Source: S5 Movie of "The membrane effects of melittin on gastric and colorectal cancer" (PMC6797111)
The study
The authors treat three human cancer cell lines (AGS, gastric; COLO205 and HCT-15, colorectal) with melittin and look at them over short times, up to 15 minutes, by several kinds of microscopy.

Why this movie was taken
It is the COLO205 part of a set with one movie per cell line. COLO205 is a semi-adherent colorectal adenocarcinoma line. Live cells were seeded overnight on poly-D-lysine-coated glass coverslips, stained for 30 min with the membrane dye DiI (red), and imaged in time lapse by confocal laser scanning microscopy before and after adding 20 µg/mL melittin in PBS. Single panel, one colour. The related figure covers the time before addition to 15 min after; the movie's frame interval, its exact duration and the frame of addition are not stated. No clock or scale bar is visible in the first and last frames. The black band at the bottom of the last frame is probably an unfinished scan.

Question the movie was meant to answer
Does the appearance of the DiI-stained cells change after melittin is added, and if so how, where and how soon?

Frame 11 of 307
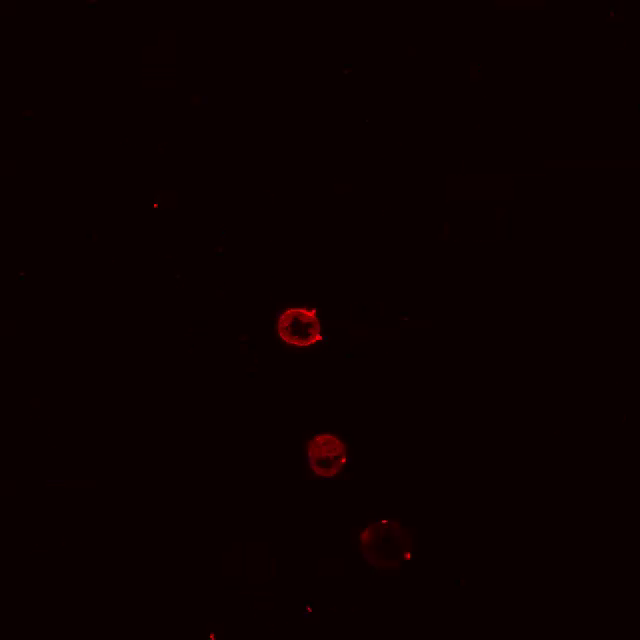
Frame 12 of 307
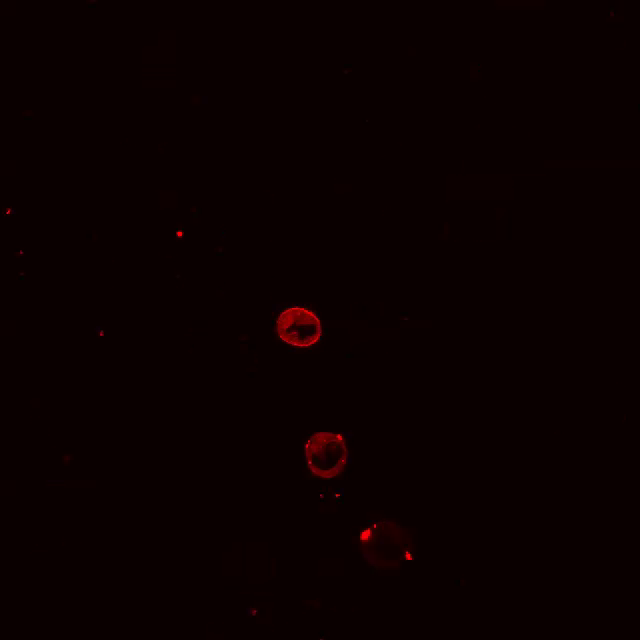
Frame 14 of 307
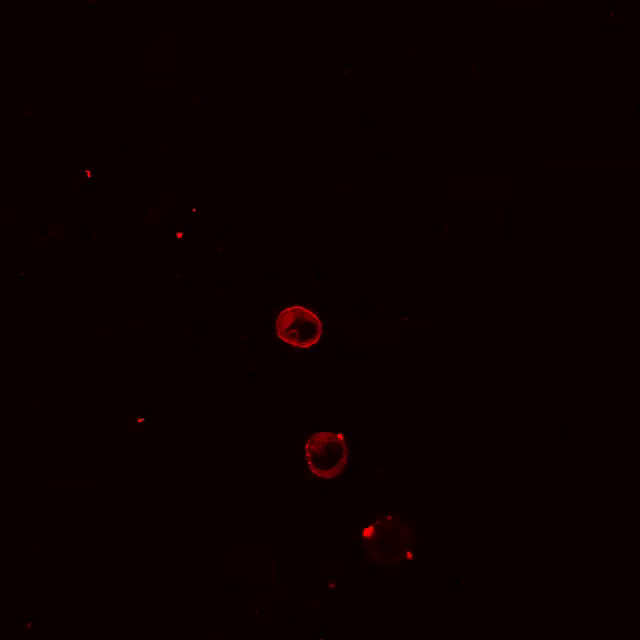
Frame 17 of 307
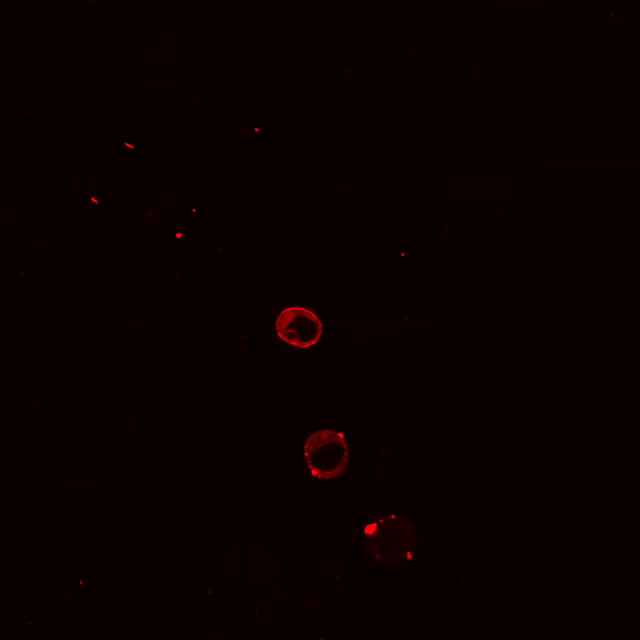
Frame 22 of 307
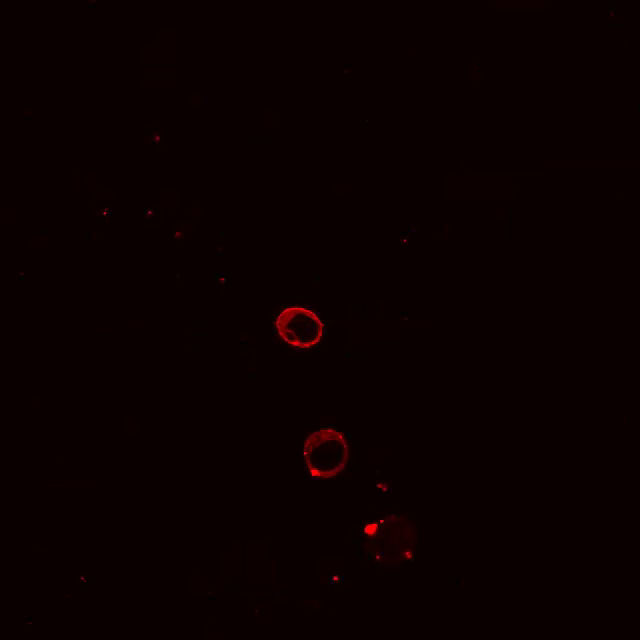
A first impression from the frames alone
The unstained interiors, probably nuclei, enlarge and round out far more than the cells widen. Seen: from frame 11 the lobed interior of the bright cell becomes a large smooth oval. It roughly doubles in area, while the cell widens by only about 4% (earlier measurements). The filled cell gains a large clear interior. Established: nuclear volume often follows cell volume osmotically, and a folded envelope holds spare area. Inference: leakage or swelling could fill out the envelope faster than the cell surface, so nuclear shape may be an earlier and more sensitive readout of melittin than blebbing. Part of the change at frame 12 could be a deeper slice. However, the interiors keep opening over frames 12-17, when the landmark specks look steady.

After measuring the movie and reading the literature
Nuclear rounding after melittin, mostly confounded by refocusing
After melittin is added, the dark interiors of two cancer cells look bigger and rounder, but the microscope focus was shifting just then, and only one of the two cells still shows a larger, smoother interior when compared at a similar focus.

The decisive tests cannot be run: there is no z-stack, no nuclear dye and no PBS-only movie. In the nearest substitute, a comparison at similar focus, the enlargement survives in 1 of 2 cells.

The dark interiors do look larger and rounder after addition, in 2 of 2 cells. In the bright cell the interior goes from 291 to 632 pixels between frames 11 and 27 while the cell section grows 7%; fixed thresholds agree. In the filled cell it goes from 79 to 763 by frame 24, but more than half of that comes in one frame, as its section jumps from 1477 to 1701, and it then falls to 528 by frame 40.

The trouble is the focus. At frames 9-10 most cells are gone and the two that stay shrink to cap-like sections; the bright cell's earlier section returns at 11 and a different one appears at 12. The landmark specks are not steady: one appears at 12 and fades by 22, a second peaks at 15 and is gone at 21, a third rises from 16. A slow sweep through depth would give this. The background is also frozen by compression in places, so specks are weak evidence either way.

By frames 70-120 the specks are roughly back in their frame 13-15 state. Between these windows the bright cell's interior rises from 429 to 621 pixels and its solidity from 0.84 to 0.97, with the cell 9% larger. The filled cell's falls from 560 to 478. The untreated state was never imaged at this depth, so the twofold figure cannot be credited to melittin.

In AGS, 12 cells keep their interior-to-cell ratio (median near 0.99). Four interiors do grow x1.26-1.40, three of them along with the cell outline, and one more cell doubles later. Only 3 HCT-15 cells could be measured, with brief rises during image jumps and no lasting gain. DiI also leaves the bright cell's core while its rim brightens, so part of the void may be cleared cytoplasm.

Fig 4B shows these very cells, spiky at T0.5 and smooth at T1, but the text speaks only of swelling and blebs. Nuclear swelling and smoothing after osmotic shock or permeabilisation is established elsewhere; I found nothing on it with melittin.

My reading: mostly focus movement, with perhaps a real unfolding in one cell (about 50%, inference). That the void is a nucleus, that its volume rose, and the cause are untested. That nuclear shape is an earlier readout than blebbing is also untested: a left-hand protrusion is visible in the bright cell by frames 30-35 and small blebs by 90, but earlier blebs outside the imaged plane would be missed.

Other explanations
(a) Pure focus change or rolling, about 40%. For: spots on the third cell and B brighten and fade over frames 12-24; specks exchange. Against: A stays large and smooth when the specks return to their early state. 
(b) Loss or redistribution of DiI from cytoplasmic membranes, so that emptied cytoplasm is counted, about 25% as a contributor. For: A's core signal falls 80 to 50 over frames 11-30 while its rim rises 87 to 103; B later gains a second clear compartment. Against: a distinct inner line bounds A's void.
(c) Threshold effect of a brightening rim, under 10%: fixed thresholds give the same curve.
(d) Flow or PBS rather than melittin: cannot be tested.
(e) Codec freezing: background blocks hold fixed values and reset near frame 68. This weakens the specks as evidence both for steady focus and for my matched comparison.

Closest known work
Nearest opened: PMC12807876 (passages): nuclear swelling and envelope smoothing under osmotic shock, and controlled colloid-osmotic nuclear swelling in digitonin-permeabilised cells, with nuclear markers. Same kind of event; differs in agent and cell line. Left as new would be only the melittin/COLO205 case, seen in 1 of 2 cells.
Also: PMC11661296 (abstract only), nuclear deformation by osmotic shock or necrosis. PMC9410708 (abstract only), nuclear size set by colloid osmotic pressure in fission yeast. PMC5682879 (passages), pores and swelling before lysis in pyroptosis; no nuclear expansion in the passages read. PMC6994697 (passages), lytic death with swelling and blebs. PMC5571175 (abstract only), melittin on red cells, which have no nucleus. No paper found on melittin-driven nuclear unfolding; the search covers open titles and abstracts only.

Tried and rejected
First crop box missed cell A, redone. First speck search swamped by flat codec blocks, redone; two hand-placed speck positions in a check were wrong. Bright-field size tracking in S2 failed, n=1, not used. Third cell's outline too dim for a stable area. Untreated frame-5 cells as a baseline: interiors from 77 px of 1373 to 500 of 2183, so section level and cell variation alone span a wide range.

